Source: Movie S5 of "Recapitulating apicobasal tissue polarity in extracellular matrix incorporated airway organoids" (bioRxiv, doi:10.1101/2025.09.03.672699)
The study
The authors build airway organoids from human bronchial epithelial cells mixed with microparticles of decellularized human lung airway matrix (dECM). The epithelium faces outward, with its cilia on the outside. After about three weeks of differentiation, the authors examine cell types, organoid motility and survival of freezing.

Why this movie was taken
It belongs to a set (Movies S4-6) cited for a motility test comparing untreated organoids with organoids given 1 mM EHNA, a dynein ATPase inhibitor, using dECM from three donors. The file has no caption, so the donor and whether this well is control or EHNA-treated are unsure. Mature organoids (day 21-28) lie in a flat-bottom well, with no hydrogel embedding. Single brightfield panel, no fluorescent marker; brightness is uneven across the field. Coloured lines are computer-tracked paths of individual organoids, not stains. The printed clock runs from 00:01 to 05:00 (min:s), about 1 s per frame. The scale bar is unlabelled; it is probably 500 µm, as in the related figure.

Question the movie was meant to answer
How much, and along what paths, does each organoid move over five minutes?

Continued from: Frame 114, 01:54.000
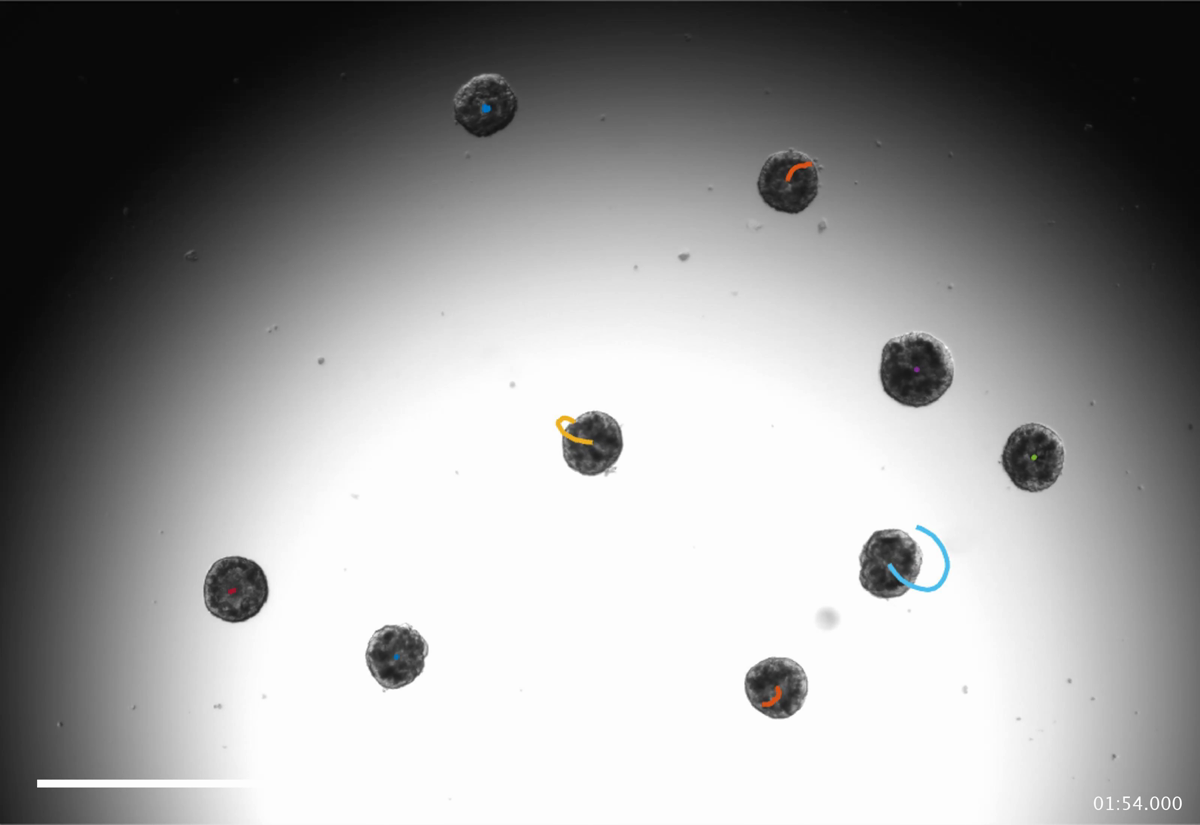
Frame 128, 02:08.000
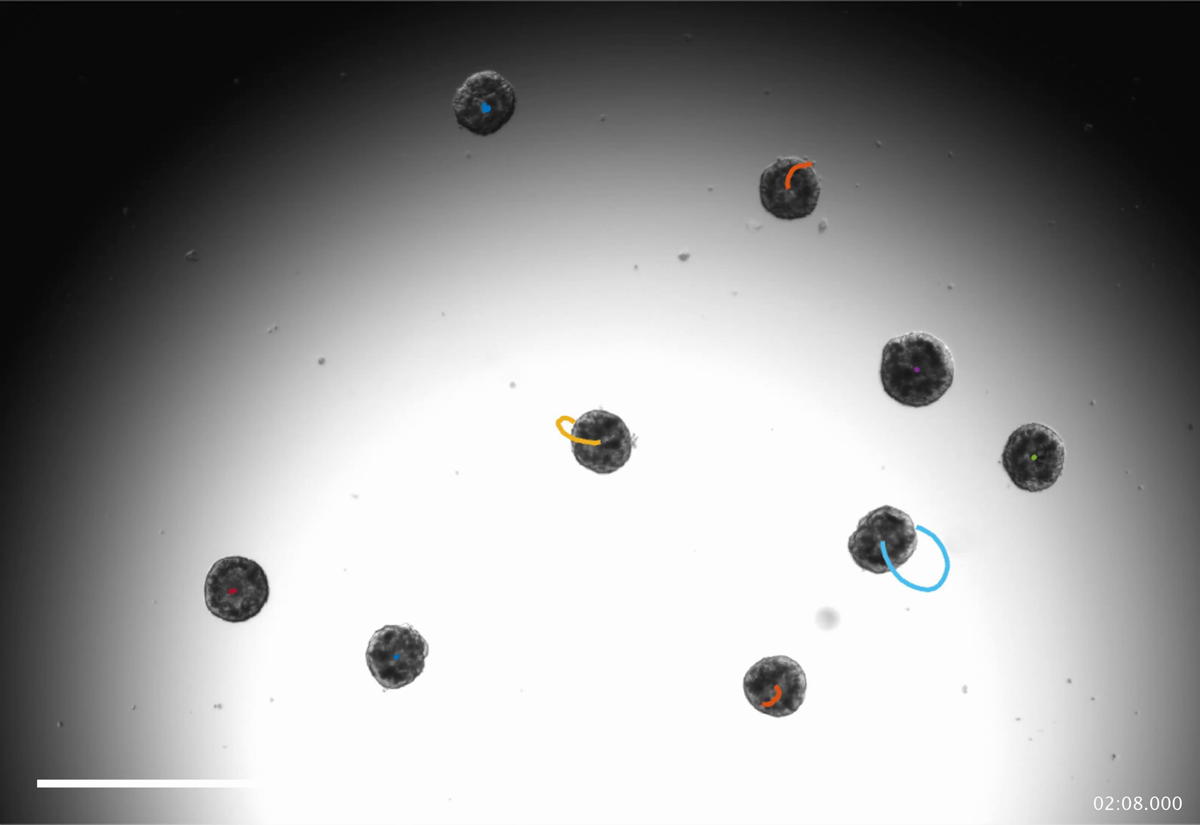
The central organoid's spin has strengthened, so its cilia are very probably still producing torque. Its clump swings counterclockwise from the lower right to the right side, about a sixth of a turn in 14 seconds, compared with a twelfth in the previous interval. It moves right and slightly up, while the particles nearest it either lie still or creep down. Flow therefore explains little of this motion, and the epithelium probably adds thrust of its own.

The fastest organoid advances nearly two-fifths of a diameter, at least matching its early pace, and now heads almost straight up as its bulge turns clockwise from the lower left toward the left. With its heading turned well past half a circle, its loop is beginning to close. Off-centre thrust thus keeps it active while limiting its net displacement, so path length reports ciliary drive better than end-to-end distance.

The upper-right organoid creeps straight down and keeps turning counterclockwise; the rest barely travel.

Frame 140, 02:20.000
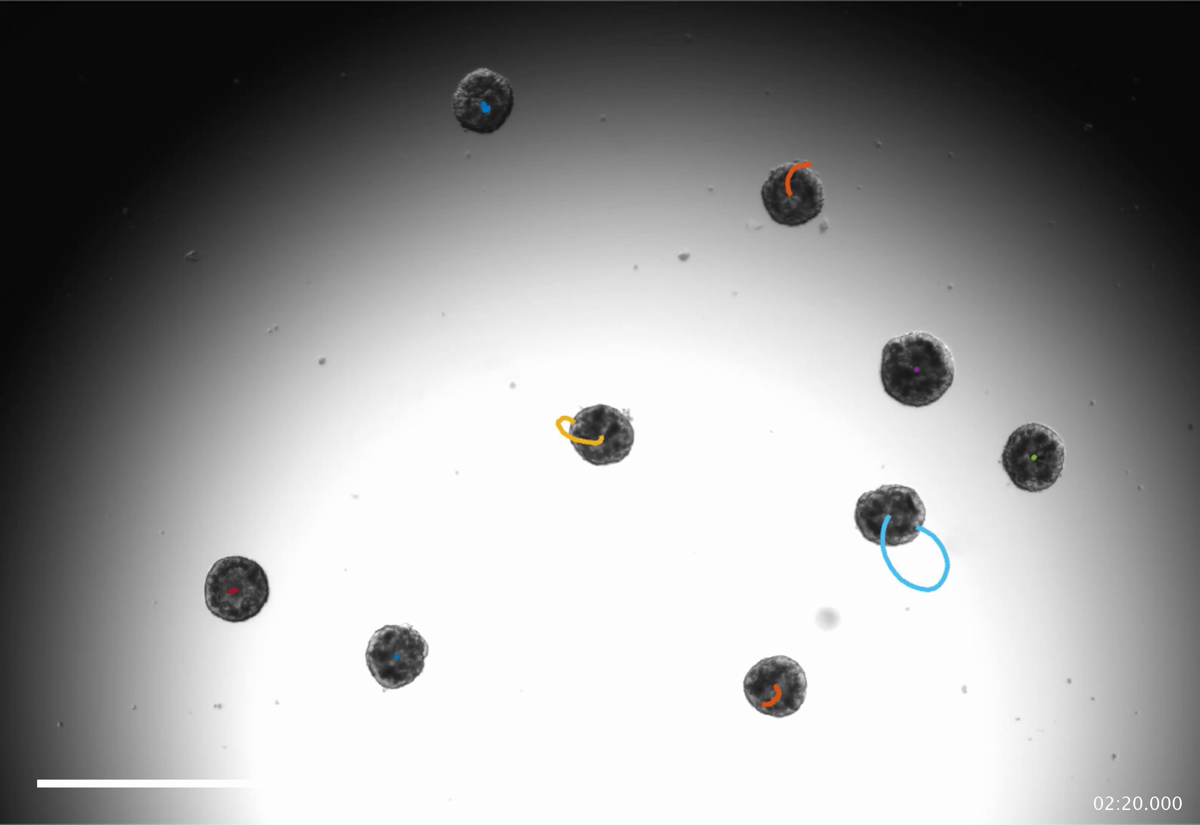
The central organoid is now probably steering itself: its path turns from rightward to upward while a loose particle near the leftmost organoids still drifts right and slightly down. Passive carriage by that flow, favoured when the two drifts matched, cannot explain the upward motion. Its clump swings counterclockwise from the right to the upper right, about a tenth of a turn in 12 seconds, and the path bends the same way. That suggests off-centre ciliary thrust here too, in mirror image to the fastest organoid.

The fastest organoid covers almost two-fifths of a diameter, slightly faster than before, and its heading tips from upward to slightly rightward. Its bulge rotates clockwise to the left side, so its wider outline probably reflects a rigid, uneven body turning rather than the epithelium deforming. Sustained pace after two minutes suggests that its dynein drive is not running down.

The upper-right organoid creeps down and right; the others scarcely travel.

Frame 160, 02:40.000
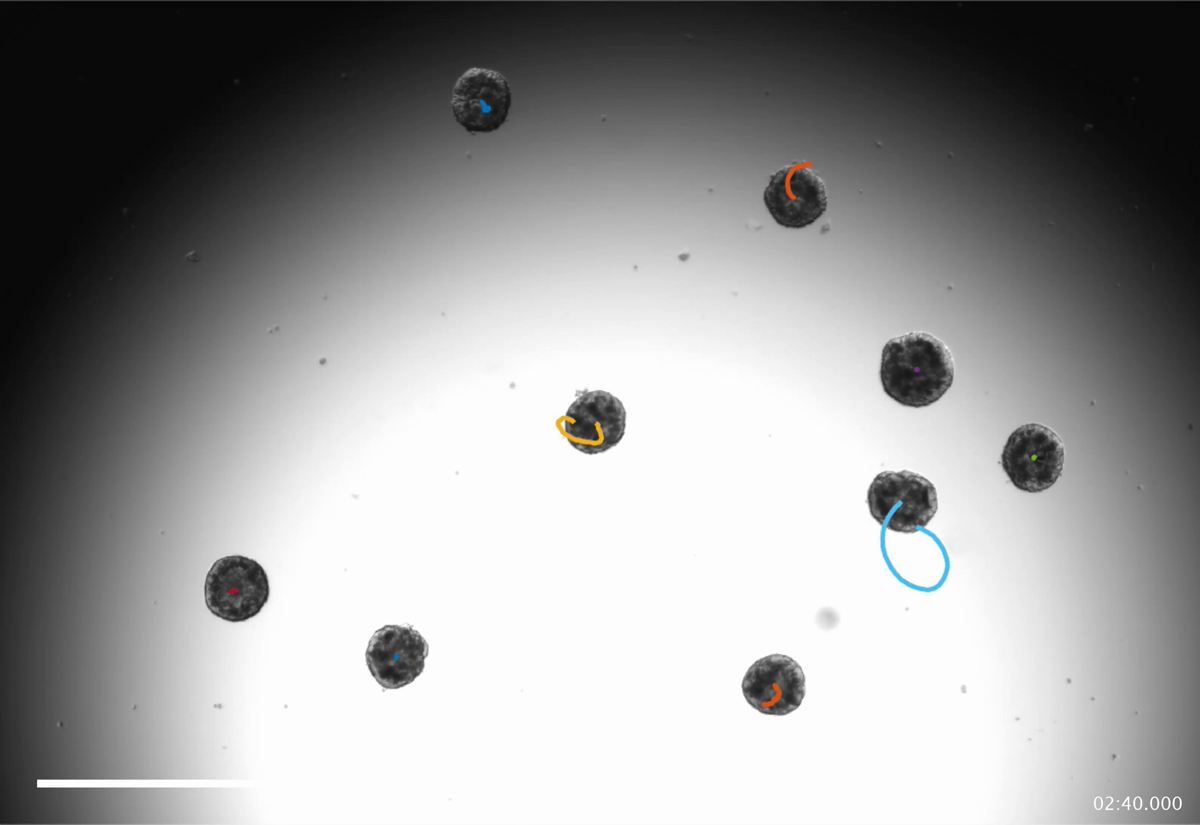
The fastest organoid loses its drive and begins to get it back within 20 seconds. It keeps its pace until about 02:25, then nearly stops travelling and turning together from about 02:28 to 02:36, before edging up and right again with a renewed clockwise turn. It covers about a quarter of a diameter overall, against two-fifths in the previous 12 seconds. So brief a lull argues against failing dynein. Loss of both travel and turning would fit firmer contact with the floor, which resists both, although a synchronous pause in beating cannot be excluded. Flow from the larger organoid ahead, roughly one diameter away, might also resist it, but no such flow is visible.

The central organoid keeps spinning counterclockwise, its clump passing from upper right to just left of the top, about a fifth of a turn, more slowly toward the end. Its path bends up and left while a loose particle near the leftmost organoids drifts right and slightly down, strengthening the case for self-propulsion by off-centre thrust. The two movers thus vary independently, which makes a well-wide loss of ciliary drive unlikely.

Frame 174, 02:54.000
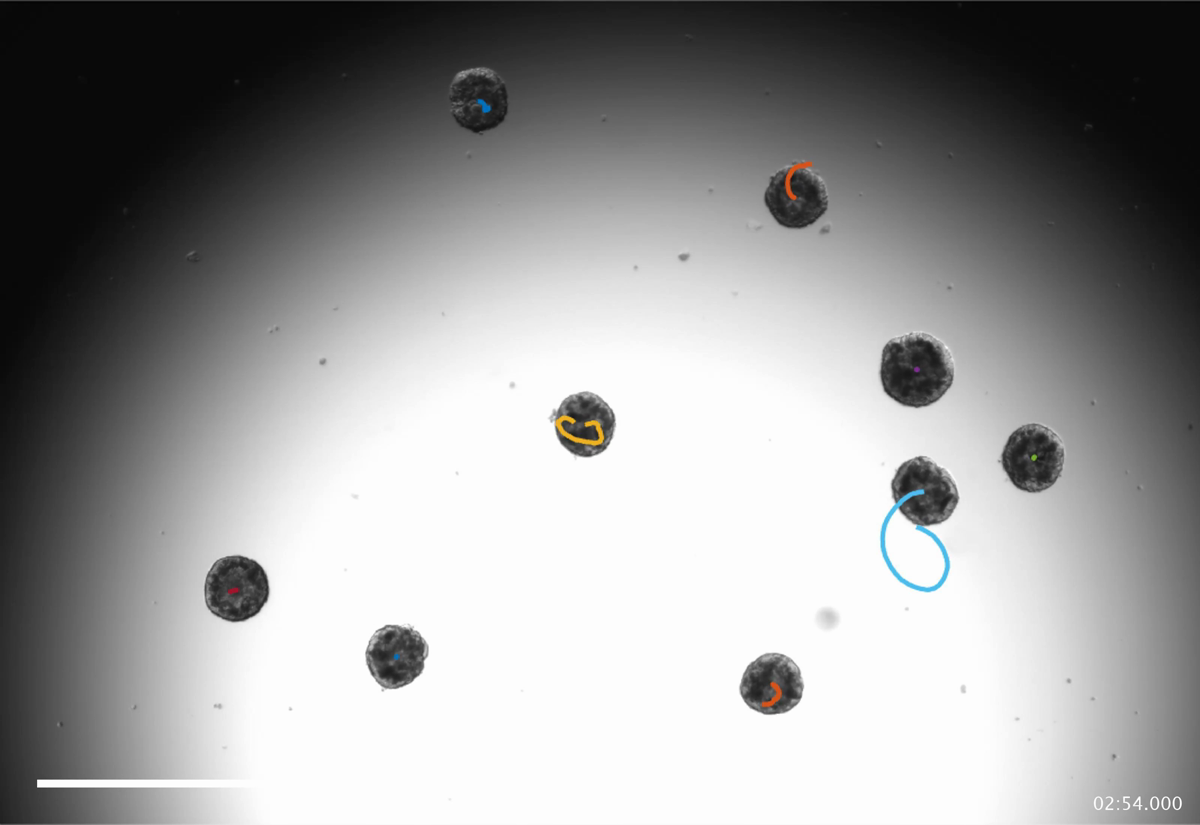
The fastest organoid has recovered much of its drive, so its recent slowdown was another reversible lull rather than failing dynein. It covers over a third of a diameter in 14 seconds and keeps going as its path bends from up-right to nearly straight right, past the underside of the largest organoid. It recovers while somewhat closer to that neighbour, which weakens the idea that outflow from the neighbour was holding it back; changing floor contact or reoriented ciliated patches now look more likely. Its uneven outline also rotates clockwise, again linking turning of the epithelium to turning of the thrust.

The central organoid's clump swings counterclockwise from just left of the top to the left side, about an eighth of a turn. Its path now runs left and slightly down, bending in the same sense, so its cilia probably still supply off-centre thrust. It too is closing a loop, losing net displacement despite continuing work.

The upper-right organoid has practically stalled again. The topmost and lowest, which hardly travel, both turn counterclockwise in place, the topmost by about a twentieth of a turn: their cilia probably give torque with little net thrust. The other four stay put.

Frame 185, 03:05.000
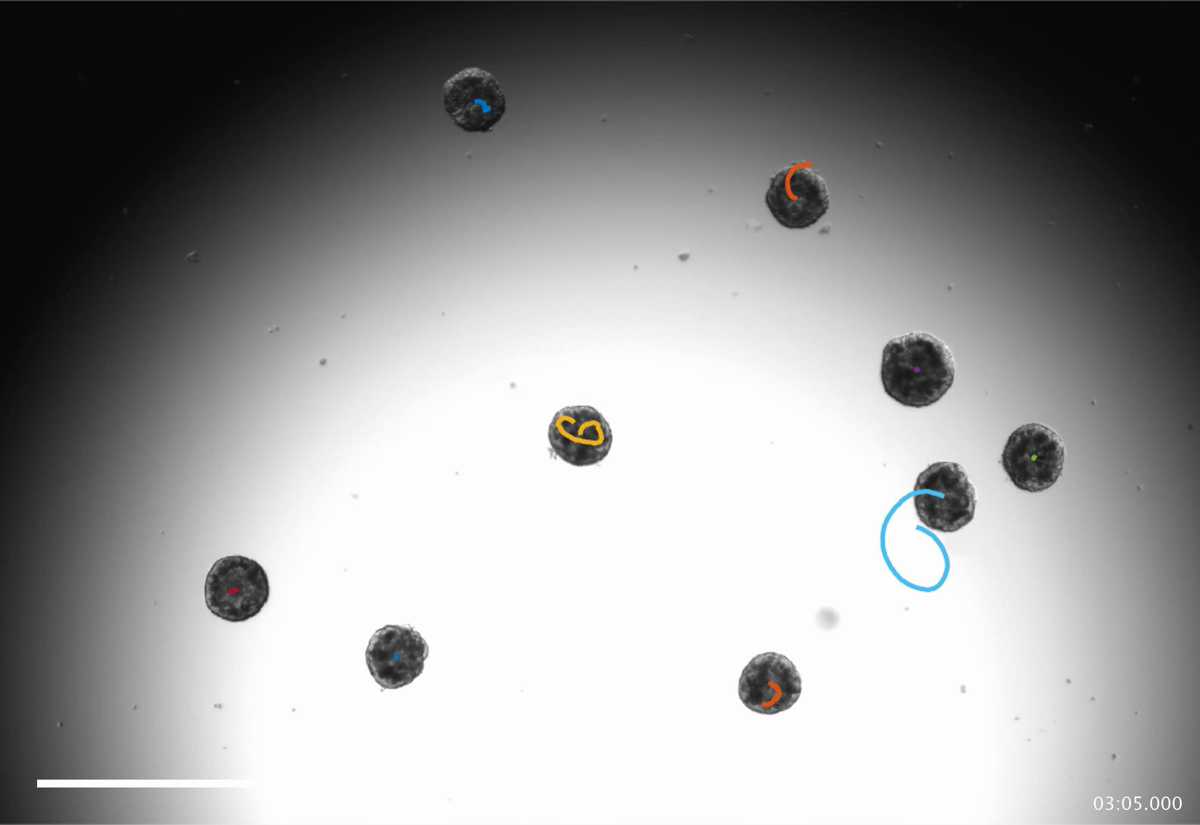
The central organoid has now come almost full circle and is repeating an earlier course, strong support for thrust fixed to its epithelium. Its clump swings counterclockwise from left to lower left, about an eighth of a turn in 11 seconds, while its path bends from leftward to downward. The same pairing of clump position and heading appeared around 00:41, as expected if the same ciliated patches have been carried round once. A loose particle near the leftmost organoids still creeps right, so that drift cannot explain this motion, and the earlier case for passive carriage weakens further.

The fastest organoid covers about a third of a diameter, slightly quicker than in the last interval, and its heading tips clockwise to right and slightly down. It keeps its pace as the gap to the rightmost organoid narrows to about half a diameter, so that neighbour exerts no obvious hindrance yet.

The topmost organoid turns counterclockwise by about a fifteenth of a turn, its quickest spin so far, while shifting only slightly left. Its ciliated patches probably generate torque that largely cancels as thrust. The lowest turns more slowly in place; the others scarcely move.

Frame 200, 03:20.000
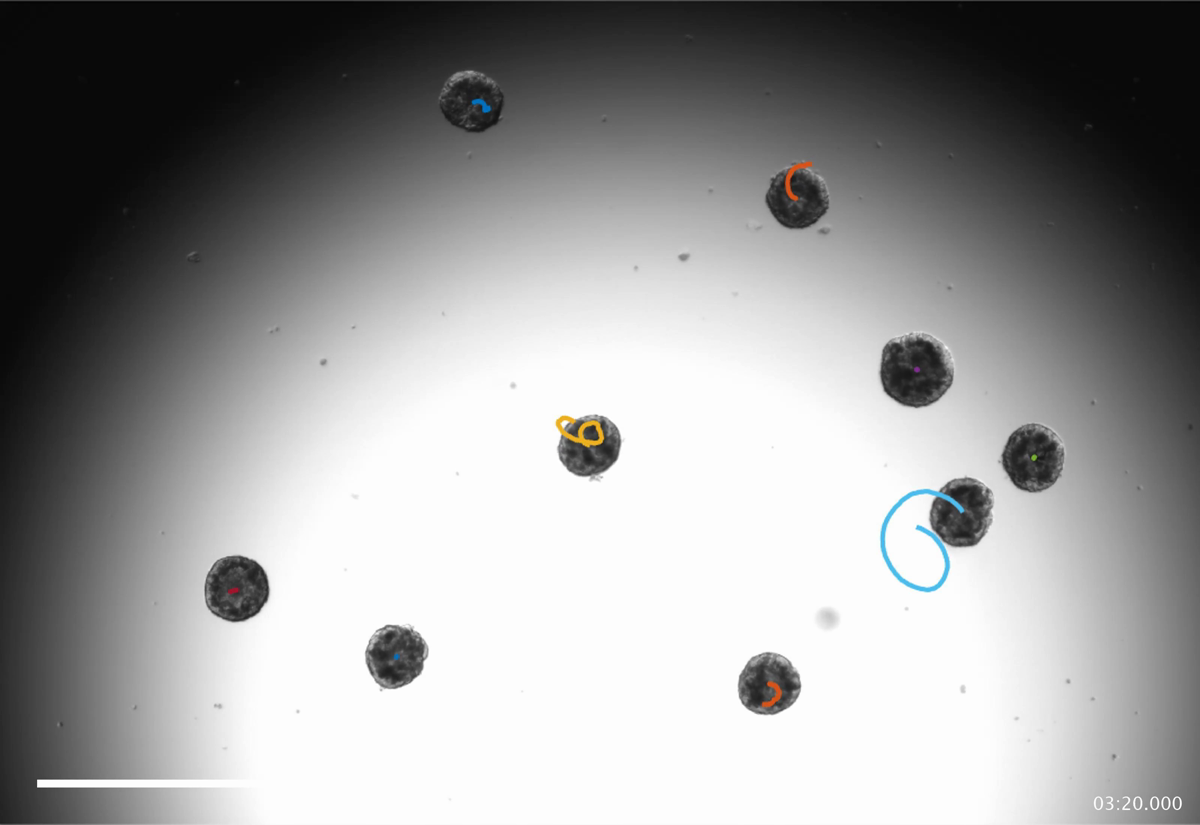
The fastest organoid steers past its neighbour instead of running into it, probably because off-centre ciliary thrust keeps turning it clockwise. It covers over a third of a diameter in 15 seconds at nearly its full pace, while its heading tips from right and slightly down to diagonally down and its body turns by almost a tenth of a turn. The gap to the rightmost organoid narrows to roughly a third of a diameter without any marked slowing, so neither flow nor drag from that neighbour visibly holds it back.

The central organoid is retracing its first circuit: its clump swings counterclockwise from lower left to the bottom, almost a fifth of a turn, while its path bends from downward to right and down. Since this heading matches the one it had at this orientation around 01:00–01:20, the earlier passive-carriage reading weakens further, though flow may still help. Its spin eases near the bottom again, but far less than last time, so orientation alone does not set its torque.

The topmost organoid creeps left and keeps turning counterclockwise, by about a twelfth of a turn; the others scarcely move.

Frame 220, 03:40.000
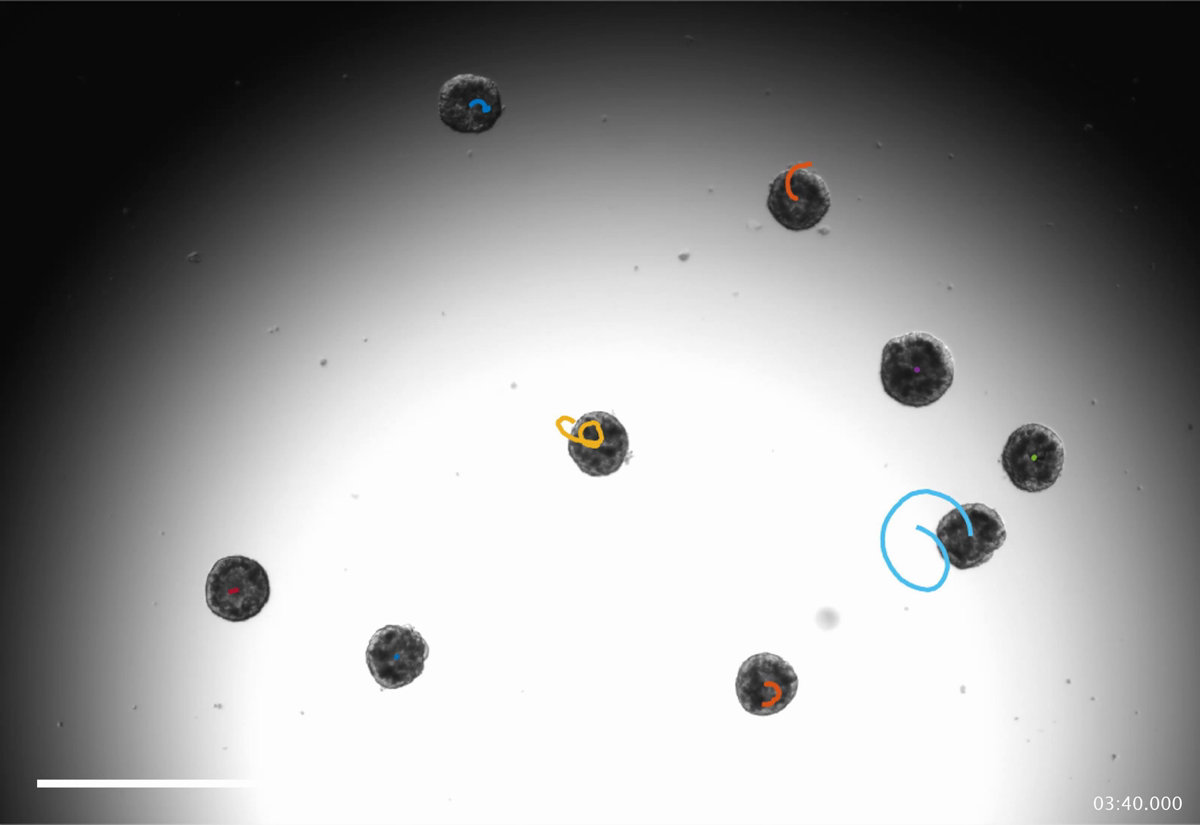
The fastest organoid has carried its epithelium through a full turn and now repeats an earlier course, the same evidence for body-fixed ciliary thrust that the central organoid gave. Its longer outline swings clockwise until it bulges right, while its heading steepens to straight down, a pairing last seen around 00:41. It keeps a fairly steady, reduced pace, about two-fifths of a diameter in 20 seconds, and the gap to the rightmost organoid widens slightly without renewed speed, so that neighbour was probably not the main cause of slowing. After more than four diameters of path it lies less than one from its start.

The central organoid's clump swings steadily counterclockwise from the bottom almost to the right, about a sixth of a turn, as it drifts right and barely upward. A loose particle well up and left still drifts right and down, so flow may assist both movers here, but cannot explain their opposite turning. The others shift only slightly.

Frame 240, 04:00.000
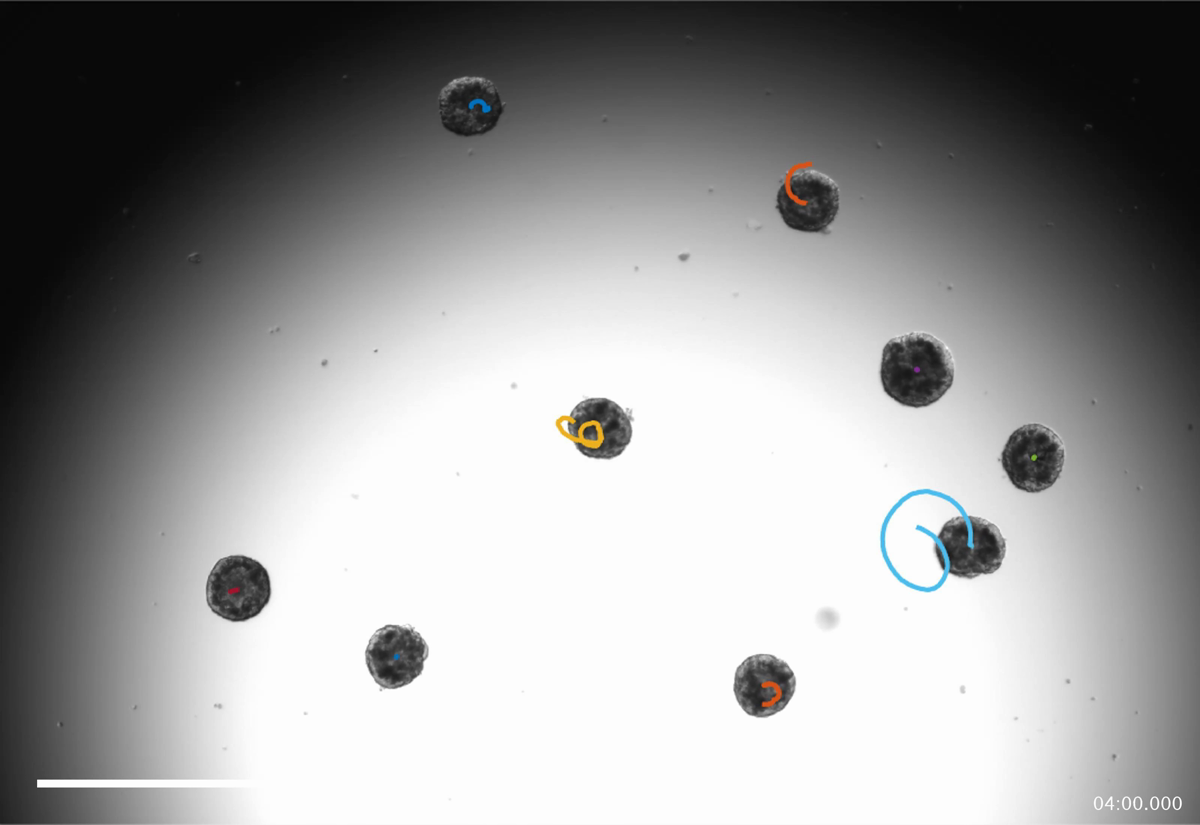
The fastest organoid has entered another lull, but this one stops its travel without stopping its spin. It creeps straight down by about a fifth of a diameter, mostly in the first seven seconds, then stays almost in place from about 03:48 to 03:56 while its body still turns clockwise, slowed rather than halted. Near 04:00 it just begins to move again. Continued turning suggests that its cilia still beat: perhaps it pivots on a point of floor contact, or thrust from its patches briefly cancels while torque remains. It moved faster at a similar orientation around 00:41, so body-fixed thrust alone cannot set its pace.

The central organoid instead speeds up late. Its clump swings counterclockwise from the right to the upper right, about an eighth of a turn, as its path turns upward, repeating the pairing seen around 02:20. This circuit took roughly 100 seconds, against about 140 for the one ending at 03:05, so its ciliary torque is not visibly running down.

The upper-right organoid creeps again, now rightward, and turns counterclockwise by about a tenth of a turn as its path bends the same way. Spin and travel resuming together beside stationary debris favour off-centre thrust over passive carriage. The rest barely travel.

